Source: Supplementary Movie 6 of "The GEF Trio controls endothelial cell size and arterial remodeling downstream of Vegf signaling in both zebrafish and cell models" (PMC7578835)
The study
The authors use zebrafish embryos and cultured human endothelial cells to ask how the guanine nucleotide exchange factor Trio, which activates small Rho GTPases, acts on endothelial cells and arteries. TrioN is an N-terminal piece of Trio that keeps the GEF1 domain (acting on Rac1 and RhoG) but lacks the GEF2 domain (acting on RhoA).

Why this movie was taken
It follows live endothelial cells (most likely HUVECs; the legend says only endothelial cells) transfected with TrioN-GFP. A companion movie shows cells with a control GFP construct. Confocal time-lapse; three panels side by side, apparently the same field: left, green, TrioN-GFP; middle, red, Lifeact-mScarlet, marking F-actin; right, white, VE-cadherin, a cell-cell junction protein labelled with a non-blocking Alexa-647 antibody. Cells were imaged for 17 h at a stated 30 frames per hour (2 min apart), played at 20 frames per second; many frames in this file appear to be repeats. No clock is described. Scale bar 20 µm.

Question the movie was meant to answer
What, if anything, happens over time to the shape, actin and junctions of endothelial cells transfected with TrioN?

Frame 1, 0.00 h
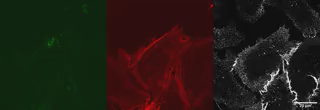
Endothelial cells line vessels as a single sheet, and their shape depends on how actin and VE-cadherin work together. VE-cadherin binds its counterpart on the neighbouring cell and connects through catenins to F-actin. In other endothelial work, Rac1 drives branched actin and membrane spreading that build and widen junctions, while RhoA drives stress fibres and contraction that pull on them. TrioN keeps only the Rac1/RhoG-activating GEF1 domain, so the experiment asks whether pushing that side alone reshapes the cells and their contacts.

At the start, the layer is incomplete. The central cell, nearly 60 µm long and roughly 1,500 µm² in area, borders a cell-free gap on one flank. There it carries a straight, Lifeact-rich actin bundle with a few short spikes, and VE-cadherin is only scattered over its surface, as expected where no partner exists. Where it meets neighbours on the opposite side, VE-cadherin gathers into narrow, jagged junctions, and actin bundles run close to some of these contacts, which suggests they are under tension.

TrioN-GFP is barely detectable: a small cluster in the central cell and faint patches elsewhere. Expression is probably just beginning, so this is close to a baseline, although low levels of active protein could escape detection.

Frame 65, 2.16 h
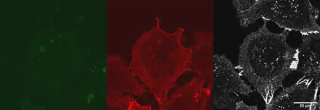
The central cell shifts from a tensed, straight-edged shape to a rounder, spread one, gaining about 30% in area (roughly 1,500 to 1,900 µm²), while its contacts become discontinuous. The thick actin bundle along its free edge fragments and is largely gone by about 1.1 h, leaving short spikes and more diffuse Lifeact. This fits a local loss of contractile bundling that lets the edge advance into the gap.

Tension has not vanished, though. Most junctions break into VE-cadherin fingers perpendicular to the border, and round gaps open and enlarge beside them. In other endothelial work, such discontinuous junctions attach end-on to stress fibres and form where one border retracts from the other (PMC2845098). The contact on one flank instead shortens and, by 2.16 h, widens into a dense plaque, probably where membranes overlap. A neighbour advances across the former gap and the two cells touch at about 1.5 h, but they end up joined mainly by thin actin-containing tethers.

VE-cadherin puncta accumulate over the cell bodies, probably endocytosed, antibody-labelled protein. TrioN-GFP remains faint and punctate, so ordinary spreading and junction remodelling in a sparse layer could explain all this.

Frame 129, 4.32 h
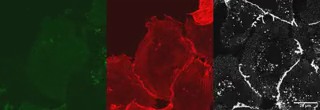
The central cell is rebuilding its contacts and still spreading as TrioN-GFP begins to fill it; its area reaches about 2,300-2,400 µm². Its gaps to the two lower neighbours narrow first. Between about 2.9 and 3.6 h the perpendicular VE-cadherin fingers there give way to nearly continuous linear junctions, with Lifeact running alongside. Actin has probably shifted from pulling end-on at isolated adhesions to supporting the whole border, after protrusions brought the membranes together. In other endothelial work, recruiting a Rac1-activating GEF enlarges cells and increases their overlap (PMC10393062).

Recovery is uneven. The former dense plaque has split into fingers and stays jagged, and a small gap persists at the lower vertex. The upper neighbours, which lack visible Lifeact, keep moving and swapping contacts, yet also form linear junctions.

TrioN-GFP becomes a faint, diffuse signal matching the cell's outline by about 2.8 h and strengthens slowly to 4.32 h, so expression is probably rising. Diffuse TrioN and junction closure therefore start together, which fits a Rac1/RhoG effect. The cell was already spreading before this, however, and ordinary monolayer repair would look the same.

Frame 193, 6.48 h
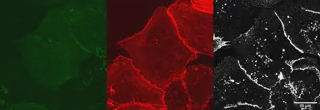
The central cell and its upper-right neighbour turn their last jagged contact into a long, linear junction. VE-cadherin fingers there merge between about 4.7 and 5.8 h, with a continuous Lifeact band alongside. TrioN-GFP brightens in the central cell and, from about 5.4 h, collects in a thin line at this border. TrioN may therefore be activating Rac1 or RhoG at the contact, although membrane overlap between two expressing cells could also concentrate the signal. The lower-left junction, with no clear TrioN line, stays linear too, so visible enrichment is not required.

The lower-right neighbour meanwhile withdraws, rounds up by 5.4 h and dismantles its linear junction. By 6.48 h two spread cells occupy its place and VE-cadherin borders are re-forming, so it probably divided, though cleavage is not clearly seen.

The upper-left neighbour pulls away over a fingered, tethered contact. The central cell extends a point toward it, probably drawn out by residual adhesion.

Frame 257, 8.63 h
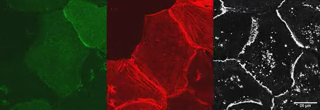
The central cell is becoming sealed into the monolayer, with contacts around nearly its whole perimeter, although one flank first advances and then gives ground. Its pointed tether disappears by about 6.85 h, and a neighbour without visible Lifeact occupies that flank and shares a thin, linear VE-cadherin border with it. The central cell holds this protrusion until about 8.1 h, then loses roughly 12 µm by 8.5 h. The contact, irregular from 7.6 h, broadens into a VE-cadherin mesh over 20 µm long as the cell recedes. In other endothelial work, such plaques form where Arp2/3-driven protrusions overlap a neighbour (PMC5738342). Because the mesh grows while the central cell withdraws, the arriving neighbour probably supplies the overlap. On the opposite flank, the re-spread cells regain linear borders, and the lower vertex closes.

TrioN-GFP rises in the central cell and, more strongly, in its upper-right neighbour, where it stays concentrated along their continuous junction.

The lower-left neighbour, with little visible TrioN, assembles parallel stress fibres from about 7.2 h, whereas the central cell has few. Yet the brightest TrioN cell also keeps prominent fibres, so TrioN does not simply abolish contractile actin, nor does it yet make this protrusion last.

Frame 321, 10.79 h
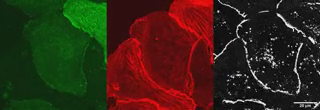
The central cell regains the ground it lost and keeps it in contact. Within about 25 min its upper-left flank, which borders the cell without visible Lifeact, sweeps outward by roughly 10 µm, and by about 8.75 h the VE-cadherin mesh has collapsed into a thin line that follows the new actin edge. The mesh was therefore transient, probably an overlap resolved as protrusion moved the contact. Tension returns briefly: perpendicular fingers form there at 9.34–9.71 h, then merge, and by 10.79 h the junction encloses a rounded lobe.

The lower-left neighbour pushes up this flank and extends along the central cell's base. Its stress fibres increasingly run parallel to their shared border, whose jagged VE-cadherin becomes nearly continuous, as if load now runs along the junction.

TrioN-GFP rises sharply in the upper-right cell, filling its cytoplasm so the junctional line stands out less, while stress fibres persist. The central cell brightens only modestly. Junctions mostly linearise, but breaks at the top and upper-right vertex show that sealing remains incomplete. A TrioN effect is plausible; crowding and migration still contribute.

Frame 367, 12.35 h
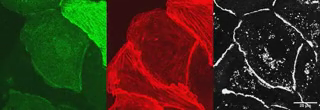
The central cell now completes a nearly continuous belt of junctions. At the top it meets a neighbour that carries TrioN-GFP but no visible Lifeact, and there an isolated VE-cadherin segment lengthens steadily until it almost spans the border by 12.35 h. The upper-left lobe advances by another 6-7 µm around 11 h into a pointed corner, showing short perpendicular fingers from 11.06 to 11.57 h. It then seals into a smooth line by 12.08 h and bows outward, without giving back the ground it lost at earlier advances, so tension there is resolved rather than absent. The upper-right vertex still has a break.

Sealing does not require actin to go quiet. The lower-left neighbour sharpens its tip, with stress fibres converging on the three-cell vertex, which probably bears load. From about 12.08 h it also extends ruffled actin over or under the central cell, while VE-cadherin stays linear.

TrioN-GFP rises in the central cell and edges its borders. In the brightest cell it forms stripes parallel to the stress fibres but not consistently on them, so neither Lifeact bleed-through nor simple actin binding explains them well. Junction stability thus coexists with contractile actin, but the low-TrioN neighbour's protrusion shows TrioN is not the only driver.

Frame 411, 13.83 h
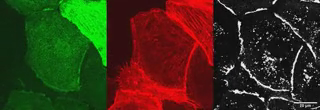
The lower-left neighbour abruptly dismantles its contractile actin and retracts, and the central cell's belt mostly survives the loss of that anchor. Between 12.58 and 12.85 h the neighbour's converging stress fibres dissolve into diffuse Lifeact. Its tip then withdraws from the three-cell vertex and becomes a compact, rounded body, fringed by 13.83 h with fine actin spikes, probably retraction fibres. It may be rounding for mitosis, but no chromosomes or cleavage are visible, so simple retraction is possible.

Its junction with the upper-left cell peels back into short VE-cadherin fingers, whereas its border with the central cell stays largely linear. VE-cadherin breaks at the old vertex by 12.85 h, rejoins, then parts again by 13.59 h. The central cell's upper-left lobe flattens into a straighter, slightly jagged edge with clearer cortical Lifeact, suggesting renewed tension.

TrioN-GFP rises modestly in the central cell and sharpens along its top and right borders. That fits a stabilising role, but contacts with low-TrioN cells on both sides differ too, so tension and geometry could also explain survival.

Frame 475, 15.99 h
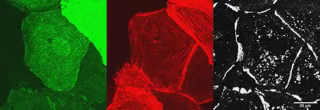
The central cell exchanges neighbours without losing its sheet integrity for long. The lower-left neighbour withdraws its actin-rich extension from beneath the central cell between 13.83 and 14.54 h. As it leaves, the VE-cadherin along that base breaks. The central cell then meets the cell below, and from about 14.9 h a thinner junction re-forms there over a Lifeact band. TrioN-GFP outlines a blunt lobe filling this space, which fits Rac1-driven spreading, though vacated room and neighbour pull could also draw it in.

The retracted cell stays compact and spiky for two hours without visible cleavage, so my mitosis suggestion looks unlikely. Its fingered contact with the upper-left cell becomes linear by about 14.9 h, a recovery that need not involve TrioN.

The central cell's left flank bows inward, then its upper corner bulges out. VE-cadherin broadens lower on this flank from 15.28 h, probably by membrane overlap, while fine actin fibres appear beside it. TrioN-GFP keeps rising, increasingly masking its border lines. Small breaks persist at vertices.

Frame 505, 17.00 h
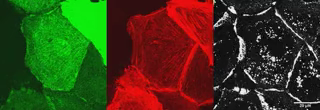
The central cell holds its enlarged area, about 2,800 µm², while it widens one contact and straightens others. On its left flank, the VE-cadherin patch lengthens upward and opens into a clear mesh about 20 µm long by 16.66-17.00 h, similar in extent to the one that later became a line. That earlier mesh grew as the flank receded, whereas this one forms along an edge that stays nearly in place. Membrane overlap probably supplies the extra adhesive area. Rac1-driven protrusion fits, but fine actin fibres still run beside the mesh, so contractile actin is not excluded. A second mesh develops from about 16.3 h near the upper-left vertex, where flanking cells show little TrioN, so high expression on both sides is unlikely to be required.

At the base, the blunt lobe becomes angular as its VE-cadherin and Lifeact bands straighten, suggesting tension along the border. The upper-left corner again puts out a small actin-rich bulge by 17.00 h.

TrioN-GFP rises by nearly a third in this last hour, its steepest climb, yet area barely changes and vertex breaks remain. Shape therefore does not simply track expression; contact on every side may now limit further spreading.

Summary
Endothelial cells seal a sheet by linking VE-cadherin contacts to actin, which can pull on a contact or support it. The central cell nearly doubles its area, from roughly 1,500 µm² at 0 h to 1,900 at 2.16 h, 2,300-2,400 at 4.32 h and about 2,800 by the end. At 0 h it borders a gap with a straight actin bundle; by 2.16 h the bundle is gone and most contacts have broken into perpendicular VE-cadherin fingers. Between 2.9 and 3.6 h the lower junctions become linear with Lifeact alongside, as faint diffuse TrioN-GFP first outlines the cell (about 2.8 h). From 5.4 h TrioN-GFP also lines a border with the brightest neighbour. The upper-left flank advances and then loses about 12 µm at 8.1-8.5 h, but regains it, and ground gained near 11 h is held at the corner to the end. The belt is nearly complete by 12.35 h and mostly survives when a low-TrioN neighbour retracts from 12.6 h; the base re-forms from about 14.9 h. By 17.00 h the cell is a broad polygon with straight borders and mesh-like patches. Protrusion probably closes gaps and overlaps membranes, while tension straightens or breaks contacts. Small vertex breaks persist.

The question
Partly. The TrioN cell enlarges, changes from an angular cell with a free edge to a spread polygon, replaces its edge bundle with junction-associated actin, and turns jagged contacts linear or reticular (0, 4.32, 10.79 and 17.00 h). In the companion control movie, the followed cell starts at a similar area (about 1,700 µm²), shrinks to about 1,200 by 13 h and ends near 1,600, so it does not enlarge, although linear junctions form there too. Enlargement and lasting protrusion therefore separate the two cells better than junction straightening does. This fits GEF1-driven Rac1/RhoG activity: Trio acting through GEF1 is reported to enlarge endothelial cells through local Rac1 and actin at junctions (PMC8467920), and recruiting a Rac1 GEF spreads cells and increases their overlap (PMC10393062). Cause is not shown, however. Over half the growth came by 4.32 h, with TrioN-GFP below a tenth of its final level; low-TrioN neighbours also formed linear junctions; stress fibres persisted in the brightest cell; and the control cell's GFP appeared late. Each movie follows one cell and Rac1 activity was not measured, so area and protrusion lifetime are needed across many cells.

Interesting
1. The central cell does most of its growing before TrioN-GFP is bright (0-4.32 h), then adds about a fifth as TrioN rises more than tenfold. A little active GEF may suffice, with neighbours later limiting growth, or early growth may be recovery and spreading into free space. The timing is clear, the explanation open. Test with inducible TrioN switched on in settled, confluent cells, with a GEF1-dead version.

2. VE-cadherin meshes are reversible, and the first grows while the central cell's flank recedes (8.1-8.6 h), then collapses into a line by about 8.75 h as that flank advances again. The neighbour's protrusion may make the overlap, and the cell's own advance may resolve it. The timing is clear, the mechanism moderately likely. Test with differently labelled neighbours and Arp2/3 or ROCK inhibition.

3. When the low-TrioN neighbour retracts, its border with the central cell stays largely linear, while its contact with another low-TrioN cell becomes fingered (12.6-13.83 h). TrioN in one partner may suffice to protect a junction. Confidence is low, since geometry differs. Test mosaic cultures, with laser-cut fibres or matched stretch, comparing contacts with two, one or no TrioN cells.

